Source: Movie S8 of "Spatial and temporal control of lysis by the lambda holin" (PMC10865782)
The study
The authors use time-lapse phase-contrast and fluorescence microscopy of single E. coli cells to ask how the phage lambda lysis proteins act on the cell envelope: the holin (inner membrane), the endolysin (cell wall) and the spanins (outer membrane).

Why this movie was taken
It is part of a test of thioflavin-T (ThT), a small dye that fluoresces when it binds RNA and DNA, as a reporter of inner-membrane permeability. The cell is an E. coli MG1655 lysogen whose prophage (λ900 Rz am Rz1 am) has amber mutations in both spanin genes; its holin and endolysin genes are intact. ThT (10 µM) was added when the prophage was heat-induced. A single panel merges phase contrast (grey) with the CFP channel (ThT, shown in green). The methods give 2 frames/s for ThT time lapses. Printed counters give phase and CFP values, with no unit shown. Scale bar 2 µm.

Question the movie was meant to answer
Does ThT fluorescence change in a cell lacking spanins, and if so, when and where relative to any change in cell shape?

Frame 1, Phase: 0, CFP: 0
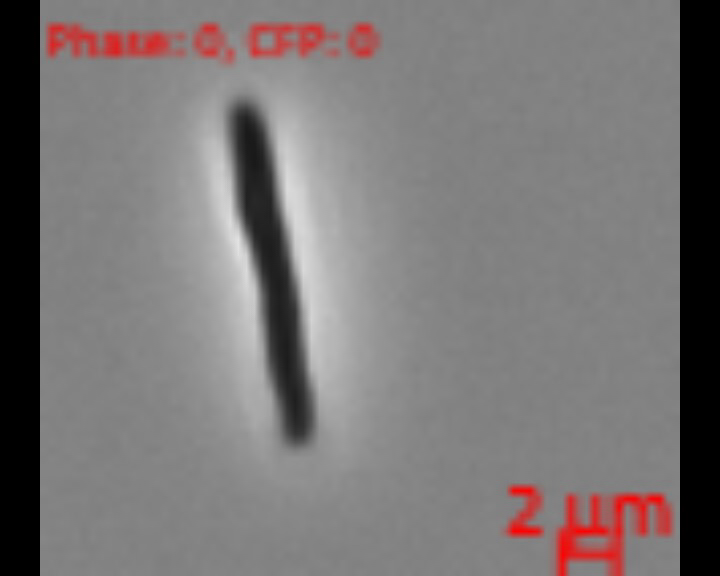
The cell is an induced lambda lysogen whose envelope still holds all its layers together: inner membrane, thin peptidoglycan wall and outer membrane. It is an intact rod about 11 µm long and 1 µm wide, uniformly phase-dark from pole to pole, so its dense cytoplasm is retained and its wall still imposes the rod shape. The slight bend along its length could be an early division site or simple curvature.

After heat induction, lambda normally builds up holin in the inner membrane while active endolysin accumulates in the cytoplasm. From other work, the holin then abruptly forms micron-scale holes and endolysin escapes and cuts the wall (PMC9636201), and the spanins Rz and Rz1 disrupt the outer membrane as the last barrier. Here both spanins are missing, so holin and endolysin can act but the outer membrane should stay; such cells end as spheres bounded by an intact outer membrane (PMC5295617).

ThT probes the inner membrane, because the dye must reach cytoplasmic RNA and DNA to fluoresce strongly. No ThT signal is visible above background, which fits a membrane, and its efflux pumps, still keeping dye out, though display scaling could hide a weak signal. Holin is probably accumulating without having triggered yet, but this frame cannot show that.

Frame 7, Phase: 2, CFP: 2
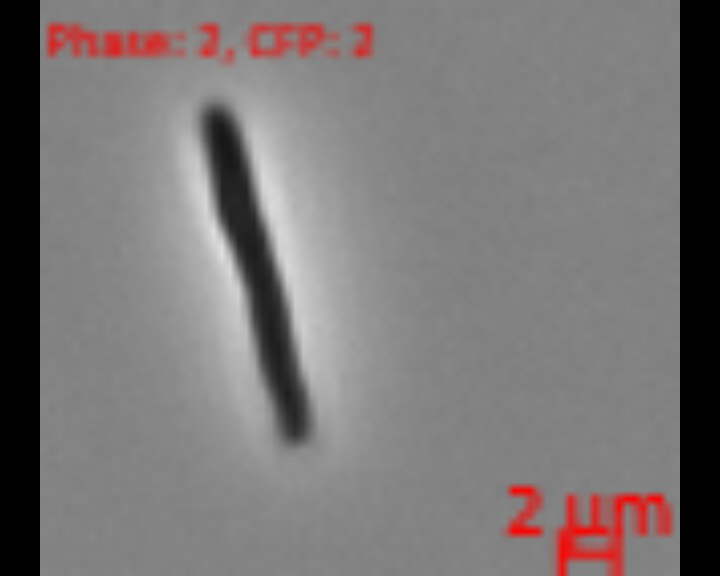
The envelope has not visibly changed: inner membrane, wall and outer membrane all still seem to be doing their jobs. The cell keeps its length, width and even phase-dark interior, so the wall still bears turgor and there is no sign of bulk cytoplasm loss. No ThT signal rises above background, which gives no evidence that dye is reaching the RNA and DNA in quantity. Holin has therefore probably not triggered yet, although lesions too small or too recent to show at this display scaling cannot be excluded.

The rod does swing a few degrees about one nearly stationary pole, carrying its slight bend with it. It moves as a stiff body, so this is probably passive drift of a cell loosely held at that end rather than wall failure. The bend's persistence suggests it is built into the wall, but does not separate curvature from an early division site.

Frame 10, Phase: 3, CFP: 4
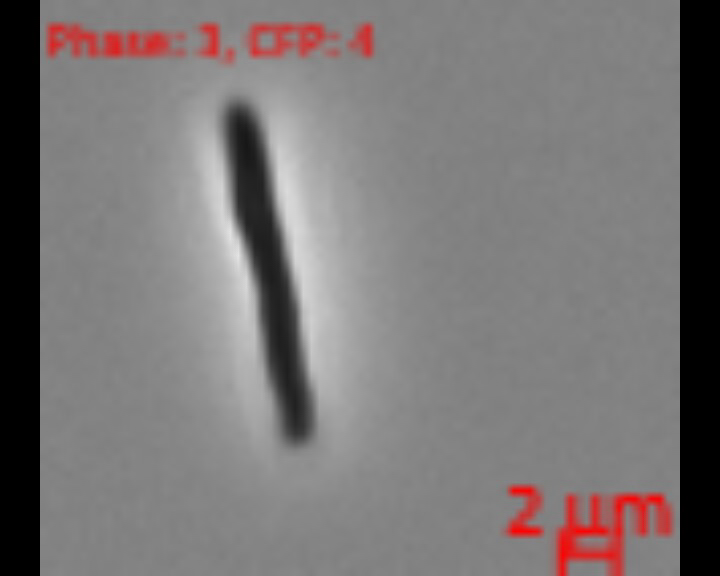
The lysogen is still in its pre-lysis state, with no visible sign that holin has opened the inner membrane or that endolysin has weakened the wall. The rod keeps its length of about 11 µm, its width and its dark, even interior, so the cytoplasm is retained and the peptidoglycan still holds the shape. ThT stays at background along the whole cell, so there is still no evidence of more dye reaching the RNA and DNA. Because holin triggering is abrupt in other work, this quiet interval says little about how much holin has already accumulated.

The cell swings back by 3–4° about the same nearly fixed pole, undoing most of its previous swing, and its bend travels with it unchanged. This supports the reading of a stiff cell rocking on a loose attachment: a wall being cut by endolysin would be expected to let the rod widen, bulge or shorten, and none of these is seen.

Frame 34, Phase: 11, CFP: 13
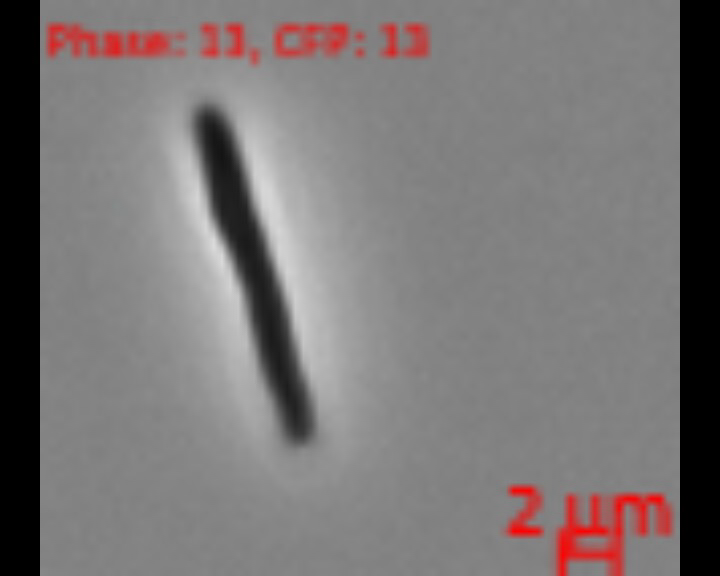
The lysogen remains in its pre-lysis state: over about nine further counts, the inner membrane still gives no sign of extra dye entry and the wall still holds the rod. ThT stays at background from pole to pole, and the cell keeps its length, width and dense, phase-dark cytoplasm, with no bulge or shortening. Holin has therefore probably not triggered, and endolysin, if present, is probably still confined to the cytoplasm away from its peptidoglycan substrate. The absence of spanins would not be expected to show yet, because they normally act after the wall is cut.

The cell goes on rocking about its nearly fixed pole, swinging out, returning and swinging out again. Its shoulder and slight bend persist through these reversals, which fits thermal or fluid-driven wobbling of a stiff, tethered cell rather than progressive wall failure.

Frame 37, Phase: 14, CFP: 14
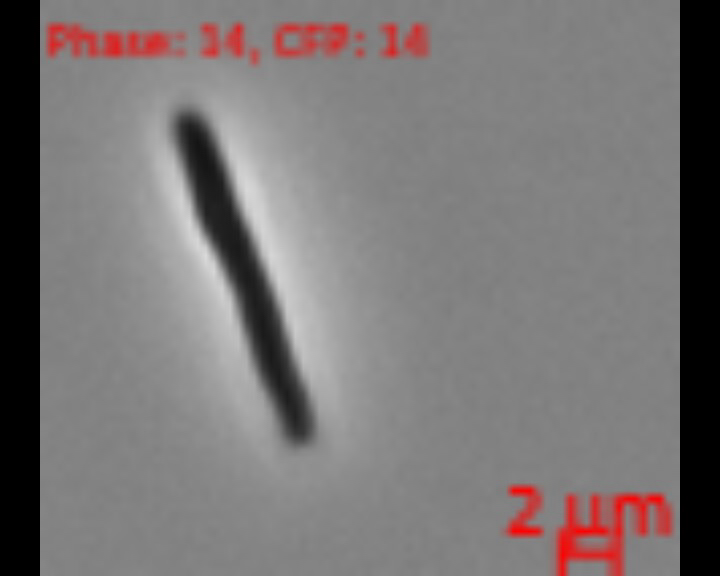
The lysogen stays in its pre-lysis state over this short interval, about one count on the CFP counter. ThT remains at background along the whole cell, so there is still no evidence that the inner membrane has become more permeable to the dye. The rod keeps its length, width and dense, phase-dark cytoplasm, so the peptidoglycan is still bearing turgor and endolysin has had no visible effect on it.

The cell keeps swinging outward about its nearly fixed pole, by 3–4° in small steps, carrying the same shoulder and slight bend. This supports the reading of a stiff, loosely tethered cell being jostled. Holin has probably still not triggered, and because ThT and shape are both unchanged, the movie cannot yet show which would respond first.

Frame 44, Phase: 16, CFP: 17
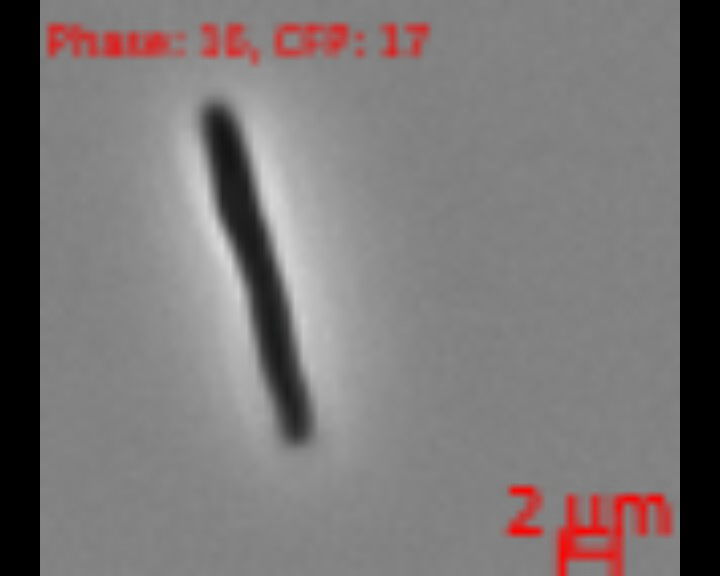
The lysogen still shows no sign of lysis: over another two to three counts, the inner membrane gives no evidence of increased dye entry and the wall continues to hold the rod. ThT stays at background along the whole cell, and the cytoplasm remains evenly phase-dark, so there is no visible loss of its contents. Length, still about 11 µm, and width are also unchanged, so endolysin has not measurably weakened the peptidoglycan.

The cell swings several degrees about its nearly fixed pole, with one brief reversal on the way, and its shoulder and bend travel with it. That again fits a stiff, tethered cell being jostled. Holin has probably not triggered, and the order of any ThT and shape changes remains open.

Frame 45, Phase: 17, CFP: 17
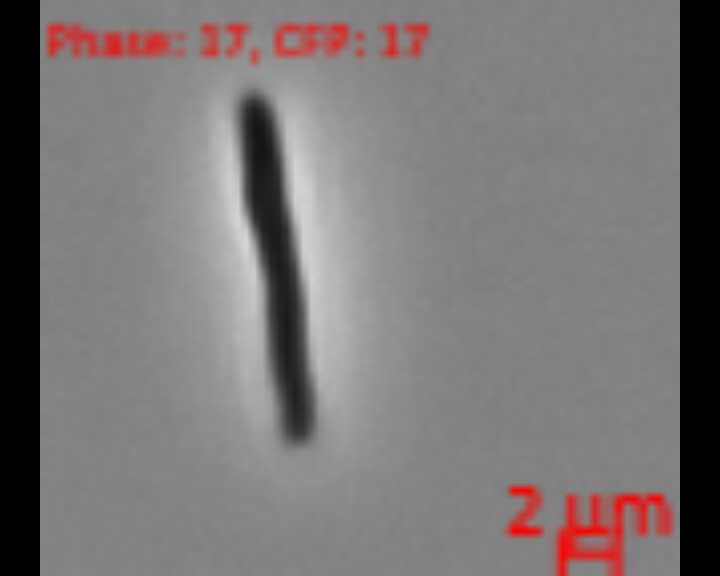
The lysogen remains in its pre-lysis state, with its wall still carrying turgor and no visible effect of endolysin. Over one phase count, the rod keeps its length, width and dense, phase-dark cytoplasm, with no bulging, shortening or fading that would point to a cut wall or lost contents. ThT is still at background along the cell, but the CFP counter has not advanced, so this may be the same fluorescence reading. The new evidence is therefore mainly about shape, and says little about whether the inner membrane has just become permeable.

The cell swings about 6° around its nearly fixed pole, carrying its shoulder and bend unchanged, as expected of a stiff, tethered rod being jostled. Holin has probably not triggered, though a very recent opening could precede any shape change and be missed here.

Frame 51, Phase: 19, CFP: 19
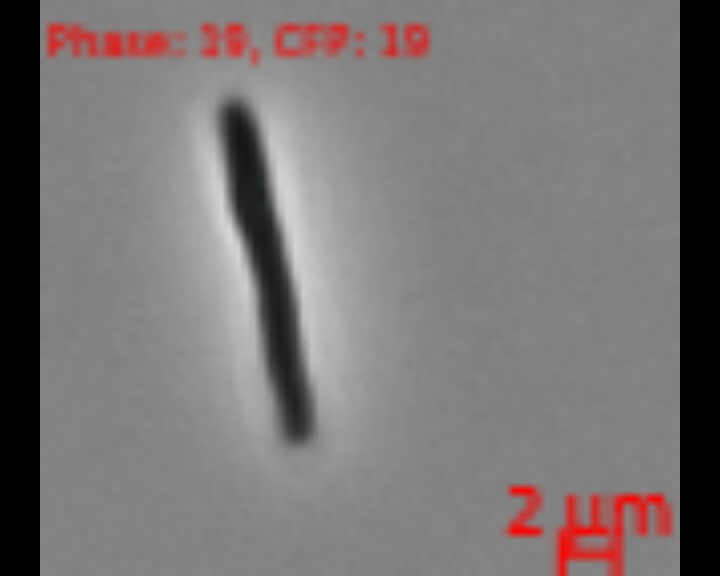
The lysogen is still in its pre-lysis state, and because the CFP counter has now advanced by two, this interval tests the inner membrane again as well as the wall. ThT shows no sustained rise along the cell. At most there is a barely detectable trace beside the shoulder that comes and goes, too weak and inconsistent to count as dye entry. The possibility raised last time, that holin had opened just before a shape change, therefore gains no support, although a small lesion with slow dye entry cannot be excluded.

The rod keeps its length, width and dense, phase-dark cytoplasm, so its peptidoglycan probably remains uncut and endolysin confined. The cell swings out about its nearly fixed pole, eases back and swings out again, a net 3° or so, carrying its shoulder and bend unchanged, as a stiff, tethered cell would. The order of ThT and shape changes remains open.

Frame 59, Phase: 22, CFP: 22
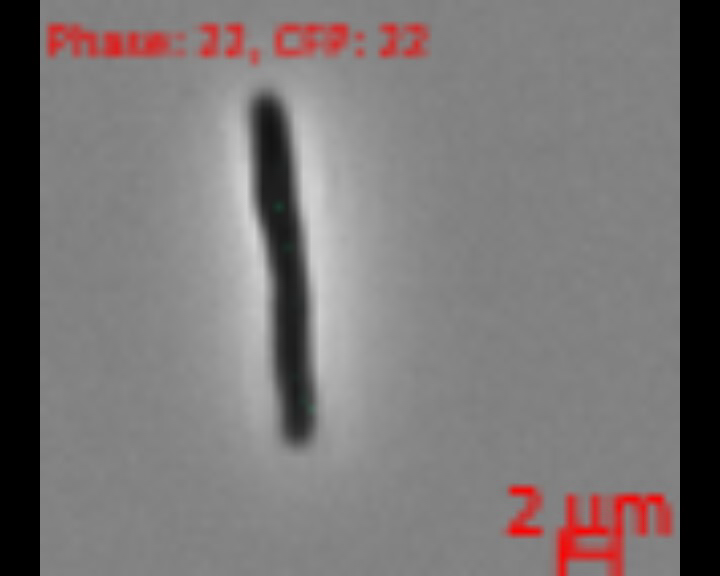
The lysogen may be at the very start of letting more ThT through its inner membrane, but the evidence is still marginal. Faint ThT specks flicker through this interval and, over its last two counts, are present in every exposure, scattered around the shoulder and in the tethered half. They are slightly clearer than the earlier flickering trace and lie on the cell body rather than in the medium. This is what a small, general rise in dye bound to RNA and DNA would look like as it crosses the display threshold. Noise could still contribute, and the specks change position, so they should not be read as individual holin holes.

The rod keeps its length, width and phase-dark cytoplasm, so endolysin has had no visible effect on the wall. The cell rocks about its tethered pole and finally swings back roughly 6° as a stiff body. If the ThT rise continues, it will have begun before any visible shape change; for now, holin triggering remains unproven.

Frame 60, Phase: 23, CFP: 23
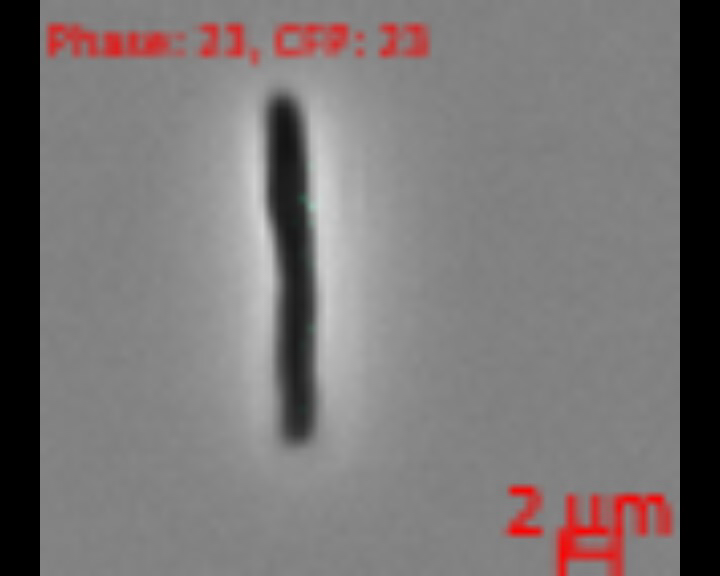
The lysogen's inner membrane is probably beginning to let in more ThT, and the case is a little stronger than one count ago. Specks of dye signal are again present, now somewhat clearer and more numerous, in a broken line from the shoulder toward the tethered half. Their persistence across successive CFP readings makes pure noise less likely, although the signal is still near the display threshold and patchy.

The specks now hug one flank, the side toward which the free end has just swung about 3°. Because the two channels may be captured at slightly different moments, this offset could simply reflect cell movement, so it does not place the dye in the envelope or mark a holin hole.

The rod keeps its length, width, shoulder and phase-dark cytoplasm, so endolysin has not visibly weakened the wall. If this faint rise is real, it precedes any shape change; whether holin has triggered remains unproven.

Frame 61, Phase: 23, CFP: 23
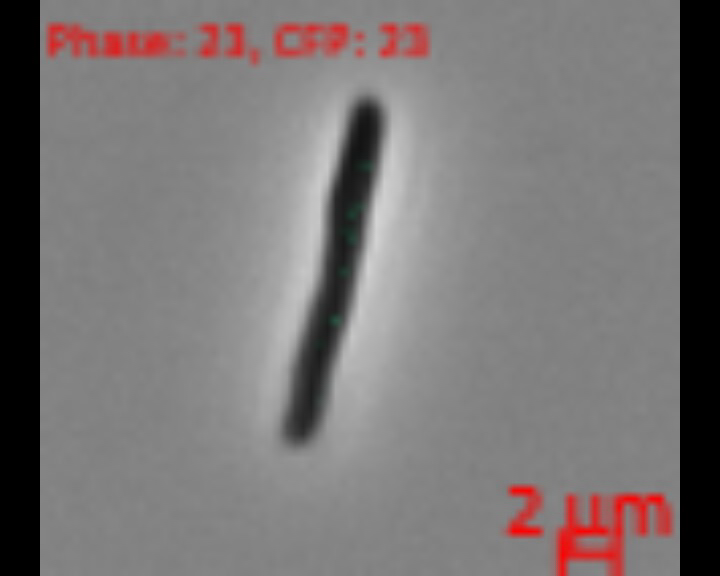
The lysogen's inner membrane is probably letting in a little more ThT, and the signal now sits where cytoplasmic RNA and DNA should hold it. The specks form a broken line close to the cell's midline, from near the free end into the tethered half, rather than hugging one flank. That supports the earlier suggestion that the flank offset came from cell movement between the two channels. The specks do not keep the same positions along the cell, so they look like a weak, diffuse rise flickering around the display threshold, not fixed holin holes. The printed counters have not advanced, yet the speck pattern differs, so this is probably a new exposure within the same count.

The rod swings about 13° around its tethered pole, its largest single swing so far, but keeps its length, width, bend and phase-dark cytoplasm. Endolysin has therefore had no visible effect on the wall. If the rise is real, it still precedes shape change; holin triggering remains unproven.

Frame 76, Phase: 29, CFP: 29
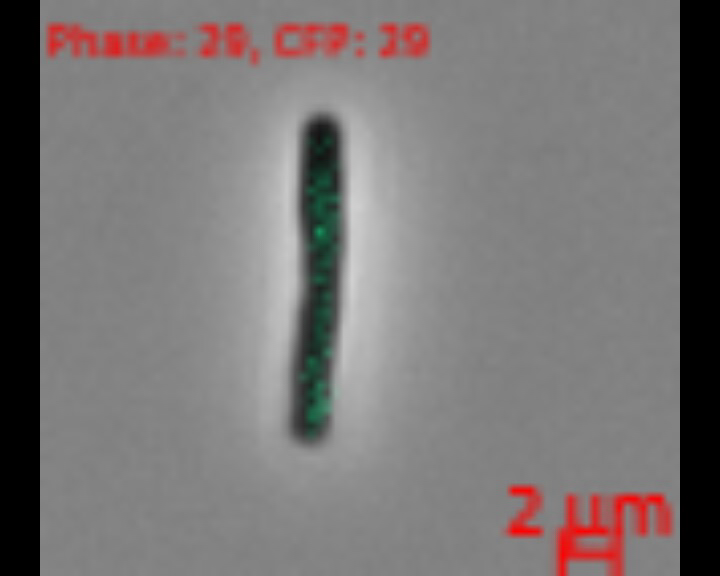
The lysogen's inner membrane is now clearly letting ThT in, so holin has probably triggered. The earlier scattered specks thicken over these six counts into signal along most of the cell, about tenfold stronger by the end and rising fastest there, which supports reading them as the start of a real rise. Dye reaching RNA and DNA through holin lesions would do this; collapse of the proton-motive force, stopping dye efflux, could contribute. Signal is stronger in each half than at midcell, possibly following nucleoids or RNA-rich cytoplasm, and weakest at the free tip; it marks no single entry point.

The wall is probably starting to yield to escaped endolysin. The rod holds its length at first, then from about count 26–27 shortens progressively, by about 7% at the end, while widening by a few percent. Turgor loss alone would be expected to narrow the cell as well as shorten it, though tilt could account for part of the change. Its bend is kept. Detectable ThT therefore precedes measurable shortening by several counts. The cytoplasm stays phase-dark, so there is no visible bulk loss, as expected if the outer membrane still holds without spanins.

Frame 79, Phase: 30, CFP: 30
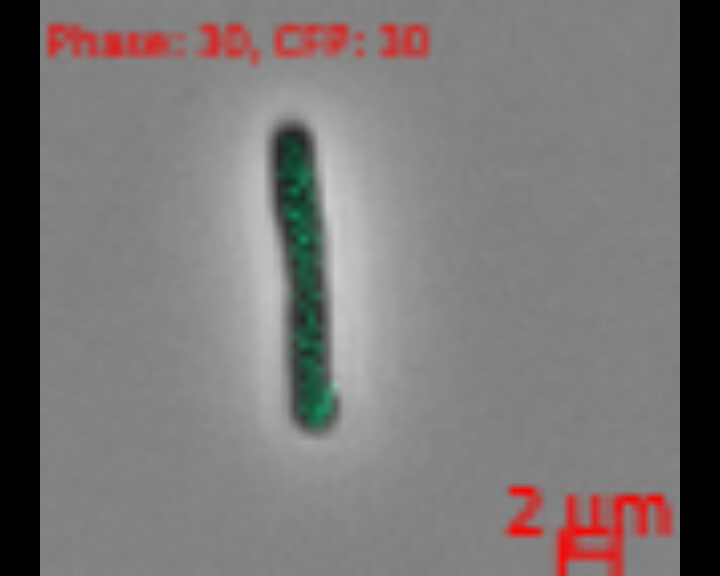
ThT keeps entering the cell, and within one count its signal reaches nearly pole to pole, so the inner membrane is probably permeable to the dye throughout this rise. Labelling extends into the previously weak free end and the midcell gap becomes less distinct. The tethered pole is among the brightest parts and keeps its label from the previous frame. That could reflect local RNA and DNA, nearby dye entry or cell movement between channels, so it does not locate a holin lesion.

The rod shortens by about another 6%, mostly late in the interval, and loses about half of its bend. The tethered pole also appears to flare slightly to one side, from about 1.2 to 1.4 µm wide, while the rest barely widens; overlaid ThT there may exaggerate this. Wall cutting by escaped endolysin could let the rod shorten, straighten and begin to give locally; turgor loss through holin lesions could let an elastic wall contract, and tilt may contribute, but neither readily explains a flare. The interior stays dark, with no visible bulk release, consistent with an outer membrane that still holds without spanins.

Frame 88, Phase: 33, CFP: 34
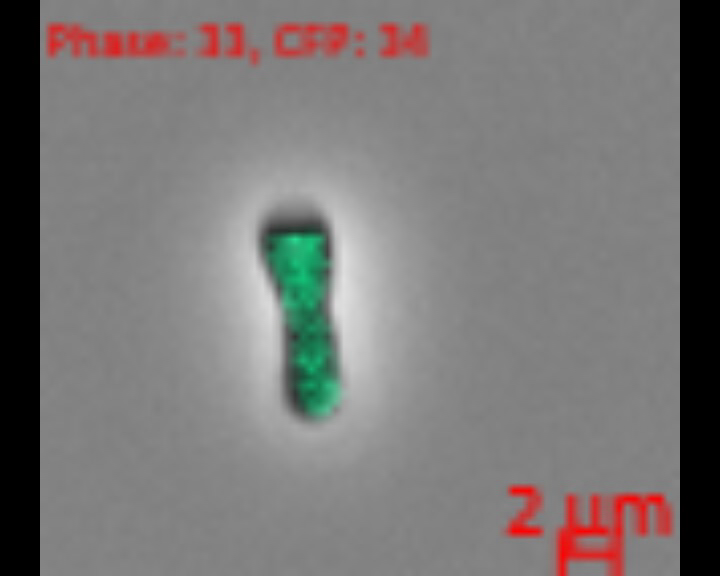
The wall is now losing its hold on the rod shape, probably because endolysin released through holin lesions is cutting peptidoglycan. Over about three to four counts the cell shortens from roughly 10 to 7 µm, slowing toward the end. Its free end swells from about 1.3 to 2.1 µm wide, while the tethered half widens later and less, leaving a waist between them. Such swelling makes simple elastic contraction from turgor loss, or tilt, inadequate on their own. Why the free end yields so much more is unclear; local differences in wall cutting or attachment of the other pole could contribute.

Near the end, the dense cytoplasm begins to draw back from the free pole: its edge there becomes flat, and a paler cap without ThT emerges beyond it while the envelope still closes over the top. This probably marks the cytoplasm separating from the outer layers, with expanded periplasm between.

ThT brightens throughout, most in the swollen end, consistent with continuing dye entry, although the thicker cell there also adds signal. The cell remains bounded and mostly phase-dark, without a visible burst, as expected if the outer membrane persists without spanins.

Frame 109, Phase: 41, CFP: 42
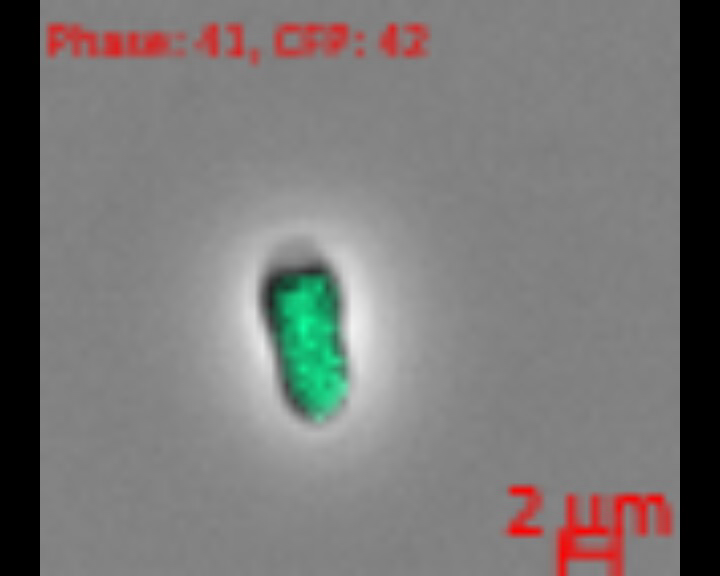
The cytoplasm draws further away from the envelope at the free pole, leaving an outer compartment that still closes over it. The pale cap, about 1 µm deep and lacking ThT signal, becomes distinct within the first two counts and then persists, with the dense, labelled cytoplasm ending sharply beneath it. The cap is probably expanded periplasm bounded by outer membrane, perhaps with wall remnants, though phase contrast cannot identify its layers.

The rest of the cell keeps rounding up, as expected if endolysin continues cutting peptidoglycan. The cell, cap included, shortens from about 7.3 to 6 µm, mostly before count 39, while the tethered half widens and the waist largely fills in. ThT brightens by about a third overall, and its peak shifts from the swollen free end to the middle of the cytoplasm, as the formerly narrow half thickens. It continues to brighten after shortening nearly stops, fitting ongoing dye entry, with thickening contributing. No burst is seen, consistent with an outer membrane still intact without spanins.

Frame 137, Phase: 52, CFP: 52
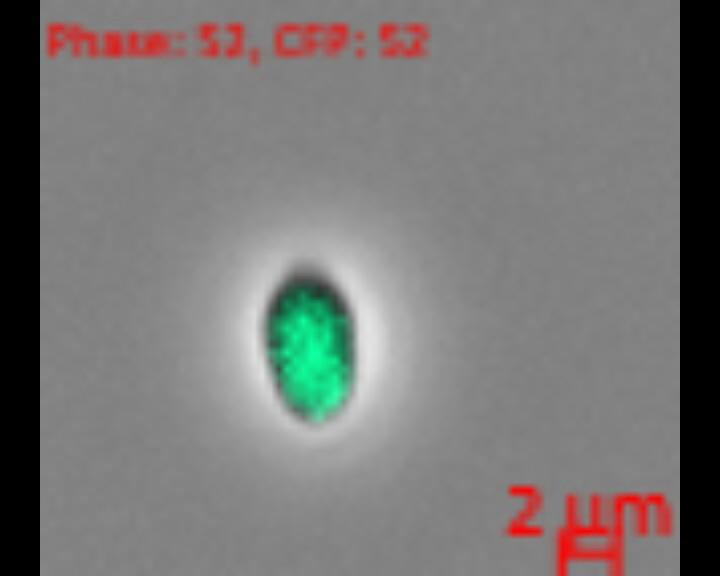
The cell keeps rounding up as the pale compartment at its free pole closes. Between counts 42 and 52 the cap shrinks, darkens and finally merges into a short dark tip, while the flat cytoplasmic edge beneath it becomes domed. Whole-cell length falls from about 6.1 to 5.2 µm, mostly through cap loss; the dense body stays near 5 µm long but widens from about 2.5 to 2.9 µm, and its waist disappears. The cap noted earlier was therefore transient. Probably the outer membrane is being drawn into a rounder shape as endolysin removes the remaining wall restraint, though leakage of dense material into the cap could also darken it.

ThT brightens further, most through the centre and tethered half, while the free-end rim stays weaker. Continued dye binding to RNA and DNA fits this, with cell thickening contributing. The contents stay phase-dark and bounded, with no burst, as expected if the outer membrane holds without spanins.

